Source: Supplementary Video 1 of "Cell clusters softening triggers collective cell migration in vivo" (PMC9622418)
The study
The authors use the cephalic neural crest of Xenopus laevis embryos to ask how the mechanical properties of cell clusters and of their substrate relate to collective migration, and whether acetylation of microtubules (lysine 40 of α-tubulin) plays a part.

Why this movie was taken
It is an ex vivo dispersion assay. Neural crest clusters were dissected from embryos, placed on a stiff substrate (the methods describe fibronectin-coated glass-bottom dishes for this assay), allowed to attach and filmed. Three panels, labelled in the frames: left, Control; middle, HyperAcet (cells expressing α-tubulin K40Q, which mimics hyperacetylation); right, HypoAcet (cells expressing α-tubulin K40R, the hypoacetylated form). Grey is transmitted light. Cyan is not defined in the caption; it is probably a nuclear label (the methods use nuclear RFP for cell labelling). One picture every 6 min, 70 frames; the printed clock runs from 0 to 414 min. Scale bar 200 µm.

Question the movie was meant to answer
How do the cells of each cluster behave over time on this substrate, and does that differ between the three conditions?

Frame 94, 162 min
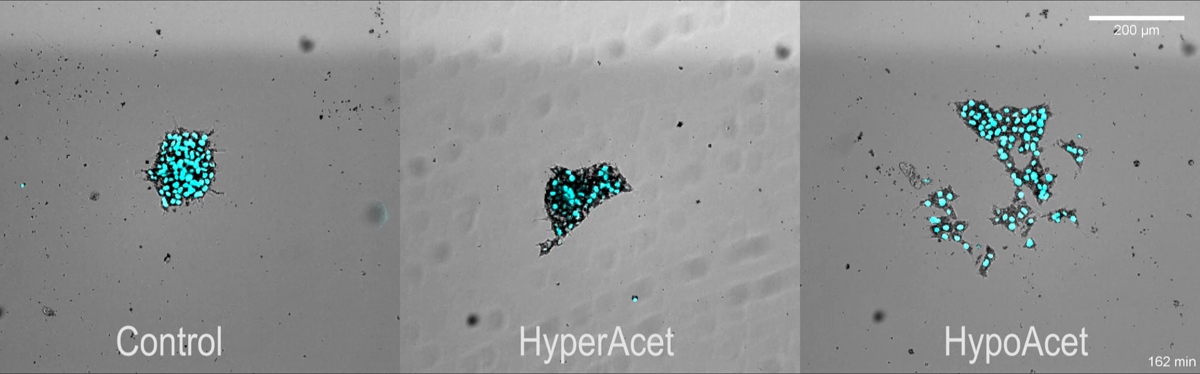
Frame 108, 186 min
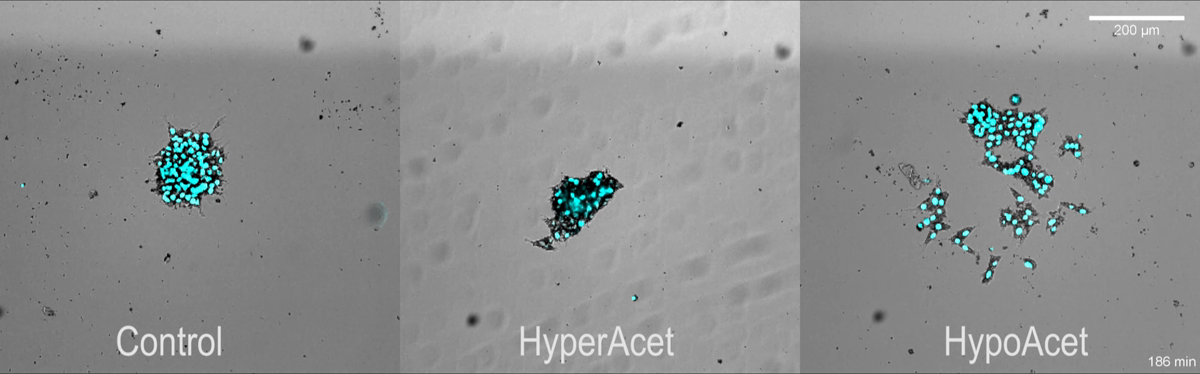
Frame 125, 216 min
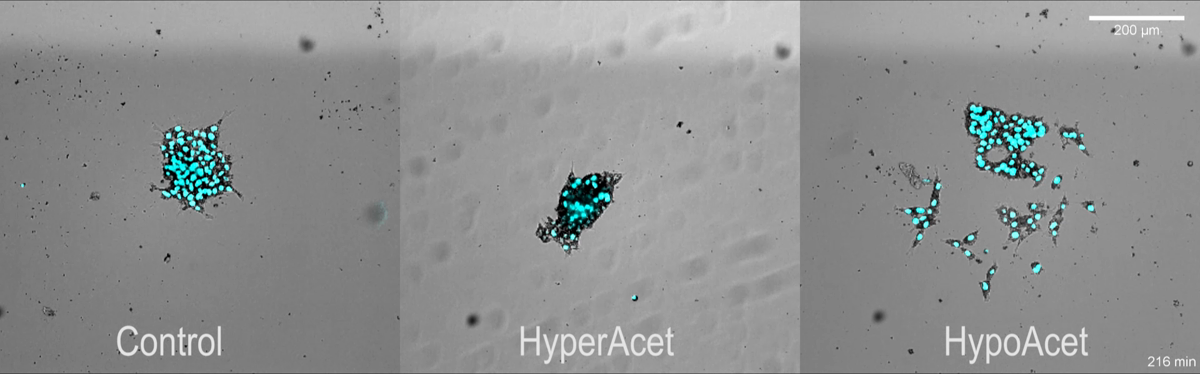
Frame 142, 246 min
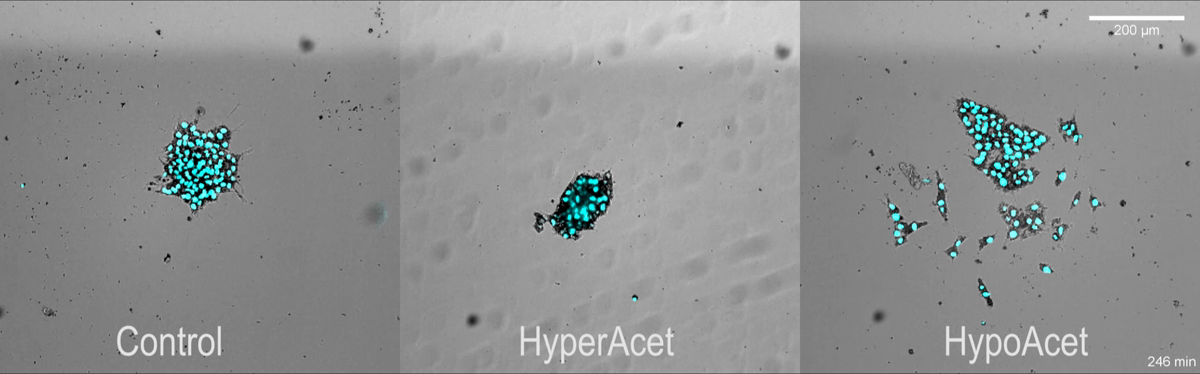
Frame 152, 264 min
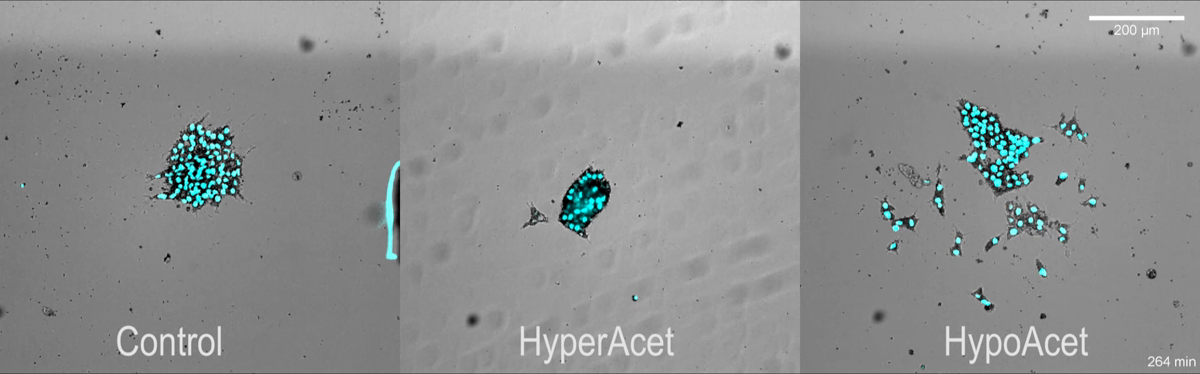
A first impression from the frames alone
HyperAcet first spreads, then withdraws from the substrate, resembling active dewetting. The K40Q cluster does not simply stay compact. It advances with two prongs until about 144 min, then loses about half of its covered area and ends as a thick, dark mass smaller than at the start. A spread-then-retract reversal is known for epithelial cell islands, in which growing contractility overcomes adhesion (active dewetting). If reproducible, K40 acetylation could shift a wetting threshold instead of merely slowing dispersal. Declining health or loss of adhesion could give the same picture, although fresh fine protrusions at the end argue against general death.

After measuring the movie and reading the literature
One hyperacetylated cell cluster spreads, then shrinks back
The one filmed cluster of frog neural crest cells carrying acetylation-mimicking tubulin first pushed out two arms and then drew back into a lump covering about half its largest area, but the only other film of such cells did not repeat this and the cause is untested.

What cannot be shown comes first. There is one pure K40Q cluster, and no force, height, adhesion or viability measurement on it. The one other film with K40Q cells, a mosaic, came out against a general rule: their bleach-normalised area neither rises and halves nor shrinks overall, though wild-type cells surround them there. Active dewetting therefore remains a guess.

The behaviour itself is real in this cluster (1 of 1). It starts as a compact oval, extends two arms of linked cells, and covers 21% more substrate by 138 min. It then withdraws in steps, with a partial re-spread at 330 min, and finishes at about half its peak and 59-66% of its start, whatever threshold is used. The body halves as well as the arms. Nuclear signal is kept while nuclei merge in projection, so cells are probably stacking rather than leaving. The final mass is only slightly more opaque than at the start, so 'thicker than before' is weakly supported. The one control cluster in the movie wavers by up to about 20% but ends larger. A nuclei-only outline misses the early spreading.

The paper plots part of this. Its mean curve for the condition declines early and then stays flat, with no peak where this cluster peaks. Modest compaction may recur among its replicates; the out-then-back sequence has no support there. The text says only that migration is reduced.

My preferred reading, at about even odds, is that this explant held together more strongly than it gripped the dish. In other samples, K40Q neural crest retains E-cadherin and pulls less on its substrate. Explants normally form stream-like segments on fibronectin, so the arms may be abortive streams that cohesion reels back; a small separated group is rejoined. Against this, lowering E-cadherin did not restore migration in vivo. Rising contractility has no direct evidence, though weak traction would also favour dewetting where traction competes with tension between cells. Failing health could explain the blebbed last frames but hardly the first retraction at 138-180 min. A quirk of this explant is possible too.

Spreading and retraction of cohesive cell groups is already known in epithelia. What is left as new is a single unexplained example in K40Q neural crest. Filming many K40Q explants on glass, with height, traction, a viability marker and mild myosin inhibition at the turn, would decide it.

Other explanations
(1) Active dewetting from rising contractility, the first reader's proposal (about 12%). For: spreading precedes retraction (1 of 1 cluster); authors list GEF-H1/actomyosin as one possible route. Against: no contractility measured; traction is lower in K40Q, though low traction would also favour dewetting where traction competes with intercellular tension, so this does not exclude it; no repeat. (2) Failing health or partial loss of attachment (about 18%). For: rounded bleb-like edges in the last frames; specks within 64 µm rise from about 4 to 10-12. Against: control specks are 7-22; new long protrusions at about 324-384 min; first retraction (138-180 min) precedes the blebs. No viability marker. (3) Peculiarity of this explant - its shape, tilt, dissection or attachment - unrelated to K40Q (about 20%). For: n = 1, no repeat, control swings of 18-20%, no peak in the paper's mean curve. Against: halving exceeds the control swings. Drift, focus or splicing unlikely: debris stays fixed and sharp.

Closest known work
Nearest opened: PMC11378474 (passages), a review: active wetting results from competition between traction and contractile intercellular forces; the opposite, active de-wetting, has been observed; both can oscillate. Same: spread-and-retract of a cohesive cell group. Different: epithelial monolayers, no neural crest, no tubulin acetylation. Left as new: one K40Q neural crest explant showing such a sequence, cause unknown. PMC9622418 (source, opened): mean compaction plotted, not the reversal. PMC5536867 (passages): Xenopus neural crest explants lose dispersion after PDGF-A/PDGFRa knockdown through N-cadherin; non-dispersal, no retraction in passages read. PMC4920151 (passages): normal explants form stream-like segments on fibronectin, possibly what the arms are; DS-epi1 morphant cells round up and fall apart, unlike here. Abstracts only: PMC8786814 (active polar fluid model), PMC13559774 (K40R slows taxane-induced GEF-H1 release and contraction), PMC13751295 (finds taxane release independent of tubulin modifications). The primary active-wetting study, cited in PMC11378474, was not found.

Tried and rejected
Duplicate or spliced frames. Threshold artefact. Arms-only retraction. Wholesale cell loss. Area from nuclei alone: it misses the early spread and only declines (10,700 -> 7,300 µm2), because few K40Q nuclei are labelled; this goes against the spreading phase, but outlines checked by eye support the texture measure. Separable-nucleus Rg2 agrees with a rise and fall (2,012 -> 3,235 -> 1,367). Specks as death marker: not specific. Raw red area in the mosaic fell about 12% but not after bleach normalisation at the inclusive threshold. Piezo1 panels as repeats. Tests that the dewetting claim needs and that cannot be run: replicate K40Q explants, height, traction and tension at the turning point, viability, myosin inhibition.

